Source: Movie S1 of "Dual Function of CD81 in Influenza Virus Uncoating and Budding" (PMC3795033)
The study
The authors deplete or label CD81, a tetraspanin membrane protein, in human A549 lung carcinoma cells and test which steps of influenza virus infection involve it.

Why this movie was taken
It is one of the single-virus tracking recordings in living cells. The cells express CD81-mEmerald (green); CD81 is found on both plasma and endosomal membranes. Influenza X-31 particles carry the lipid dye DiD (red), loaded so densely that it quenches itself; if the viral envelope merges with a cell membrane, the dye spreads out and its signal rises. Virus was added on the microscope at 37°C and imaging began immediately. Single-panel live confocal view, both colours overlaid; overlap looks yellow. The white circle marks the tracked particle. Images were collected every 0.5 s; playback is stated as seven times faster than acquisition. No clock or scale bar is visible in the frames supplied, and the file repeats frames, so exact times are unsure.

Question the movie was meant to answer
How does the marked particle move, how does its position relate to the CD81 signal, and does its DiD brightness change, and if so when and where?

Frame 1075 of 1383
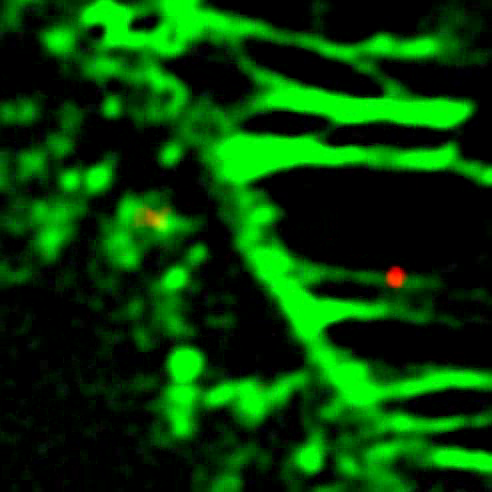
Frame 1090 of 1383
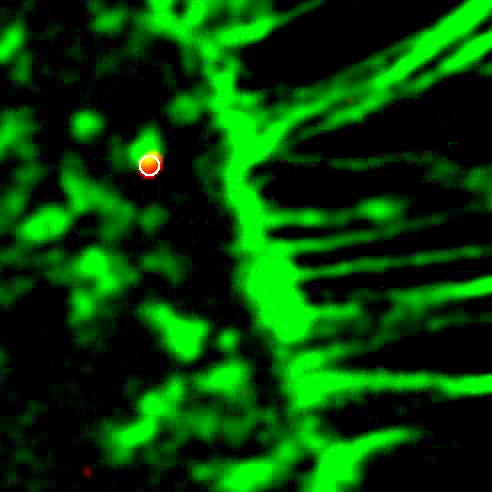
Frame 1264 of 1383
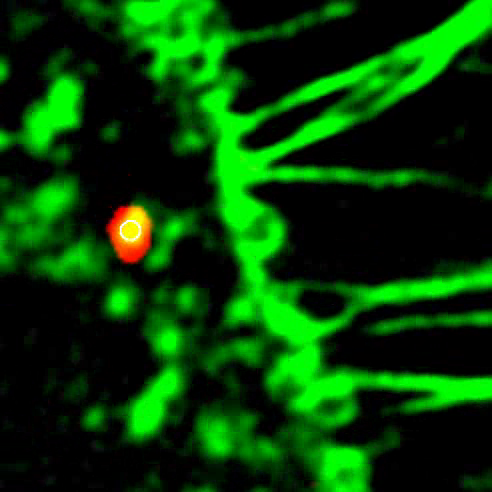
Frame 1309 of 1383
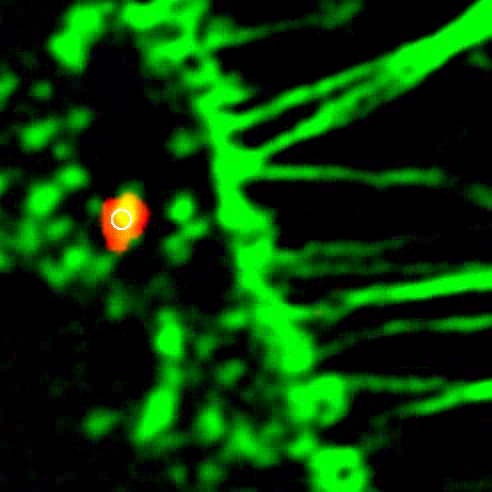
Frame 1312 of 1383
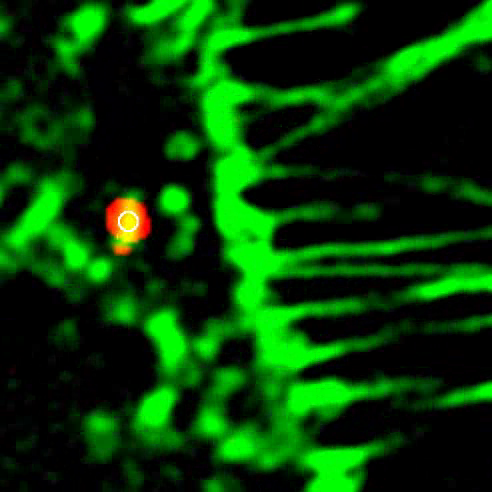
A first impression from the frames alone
Contact with a second CD81 body immediately precedes the only lasting DiD surge. Frames: earlier notes record a separate round CD81 body reaching the carrier at about 1213-1216. DiD then surges within about 12 frames to several times its earlier area and stays broad to the end, while the border layout is unchanged. Established: haemagglutinin fuses at low pH, and endosomes can exchange contents on contact. Inference: heterotypic fusion with a more acidic or CD81/lipid-rich endosome may have triggered lipid mixing, rather than gradual acidification of one carrier. This is one event, and simple overlap in the plane, or a second particle arriving with the body, could look the same.

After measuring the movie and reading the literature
Endosome contact before dye burst: trigger not shown
In one movie a second CD81-bearing vesicle touches the virus-carrying one a second or two before the virus dye brightens for good, but 13 similar contacts earlier were followed by nothing, the vesicle shows no dye, and no test available here can show that it was the trigger.

The claim that contact triggered viral fusion needs four tests: a base rate, a repeat, a check for shared membrane, and a pH reading. The pH reading cannot be made here, and one event cannot establish cause.

What is seen. In Movie S1 a second CD81 body reaches the virus carrier at frame 1216, and the only lasting dye surge follows (1 of 1). Red area is 681 px at 1213, 969 at 1216 and 1903 at 1225, a 2.74-fold lasting rise. No cut and no second red object is seen at the time. The first small rise is in the same sampled frame as contact, so only the main rise clearly comes after.

Base rate. Cuts excluded, CD81 at the carrier's rim jumps this much in 13 of 354 earlier steps, and 0 of 13 led to a lasting rise. A random time follows such a jump within 2-4 sampled frames with 7-14% probability over the whole track and 10-19% in the last stretch, but only 3-6% from frame 736. That last figure goes against my chance reading. Earlier null contacts also count for little if the carrier was not yet acidic enough.

Shared membrane. The neighbour shows no dye in 5 of 5 frames where it could be read clear of the carrier, while the carrier is saturated. Dye spots inside other CD81 bodies are visible at 1372-1381, so such dye can be detected, though their origin is unknown and they could be dye passed on later. Overlap at 1228-1231, the clipped display and sampling gaps keep merger disfavoured, not excluded.

Repeat. Movie S2 gives 0 of 1 clear repeats: CD81 bodies are mostly 17-29 px away as the red rises. A small body does pass at 16 px at 1042, at the first rise, so this negative is not clean. Vesicles without CD81 are invisible.

The likeliest reading is ordinary low-pH lipid mixing in a carrier already holding CD81, with a neighbour arriving by chance. A brief luminal exchange stays open at about one in ten.

The source paper plots this surge in Fig. 3C and attributes it to presumed maturation to low pH; the passages read do not mention the contact. Fig. 2 does not show the tracking. The nearest papers opened are PMC10397212, where endosome collisions trigger conversion, and PMC4065388, where retrovirus-carrying vesicles merge with Rab5 endosomes in step with acidification. What is left as new is one timed touch before influenza dequenching. Many fusing particles, fast volumes and a luminal pH sensor would be needed.

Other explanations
1. Contact-triggered viral fusion by brief luminal exchange without lipid mixing: about 13%. For: timing, 1 of 1 surge; kiss-and-run is documented. Against: 0 of 13 earlier jumps; 0 of 1 clear repeat. Untested: pH.
2. Full merger of the two endosomes before dequenching: about 3%. Against: no visible dye in the body at 1216-1225 and apart at 1234. Limits: clipped display, identity between samples, overlap at 1228-1231, and later dye spots in CD81 bodies (1372-1381) that might be shed or transferred dye or other viruses; origin not tracked.
3. Second labelled particle or focus change: about 7%. Against: no second red object in the crop at 1186-1264, sustained enlargement. For: red spots do appear from 1318, and Fig. 3C-2 drops and recovers strongly after fusion; one plane cannot exclude an out-of-plane arrival.

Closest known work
All opened at passages found by keyword, not in full. 
PMC10397212, nearest for contact: collisions, kiss-and-run and fusion between endosomes trigger early-endosome conversion. Same: contact precedes a switch. Differs: APPL1/EEA1, no virus in the passages read. 
PMC4065388, nearest for virus: single avian retroviruses; abrupt Rab5 acquisition by merger in 15 of 22 and 9 of 18 fusing particles, and acidification correlated with Rab5. Same: endosome merger, acidification, viral fusion. Differs: retrovirus content release. 
PMC8041880: model in which endosome fusion and fission shape pH and viral escape. Differs: theory. 
PMC2592694: DiD dequenching of dengue in endosomes. Same assay, other virus. 
Left as new: only one timed touch by a CD81 body just before influenza DiD dequenching, with cause untested.

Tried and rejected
Red brightness (saturated) was replaced by area. The first whole-movie script failed on memory. Nearest-peak contact counts overcount by splitting the carrier's CD81; rim jumps were used instead, first with cuts (17 of 369), then without (13 of 354). A contact base rate for Movie S2 was tried and rejected: it gave gap <=5 px in 50% of 112 frames, but values of 1 px sit on frames with no body nearby by eye, probably the circle's rim. Literature search did not return the classic influenza tracking papers.

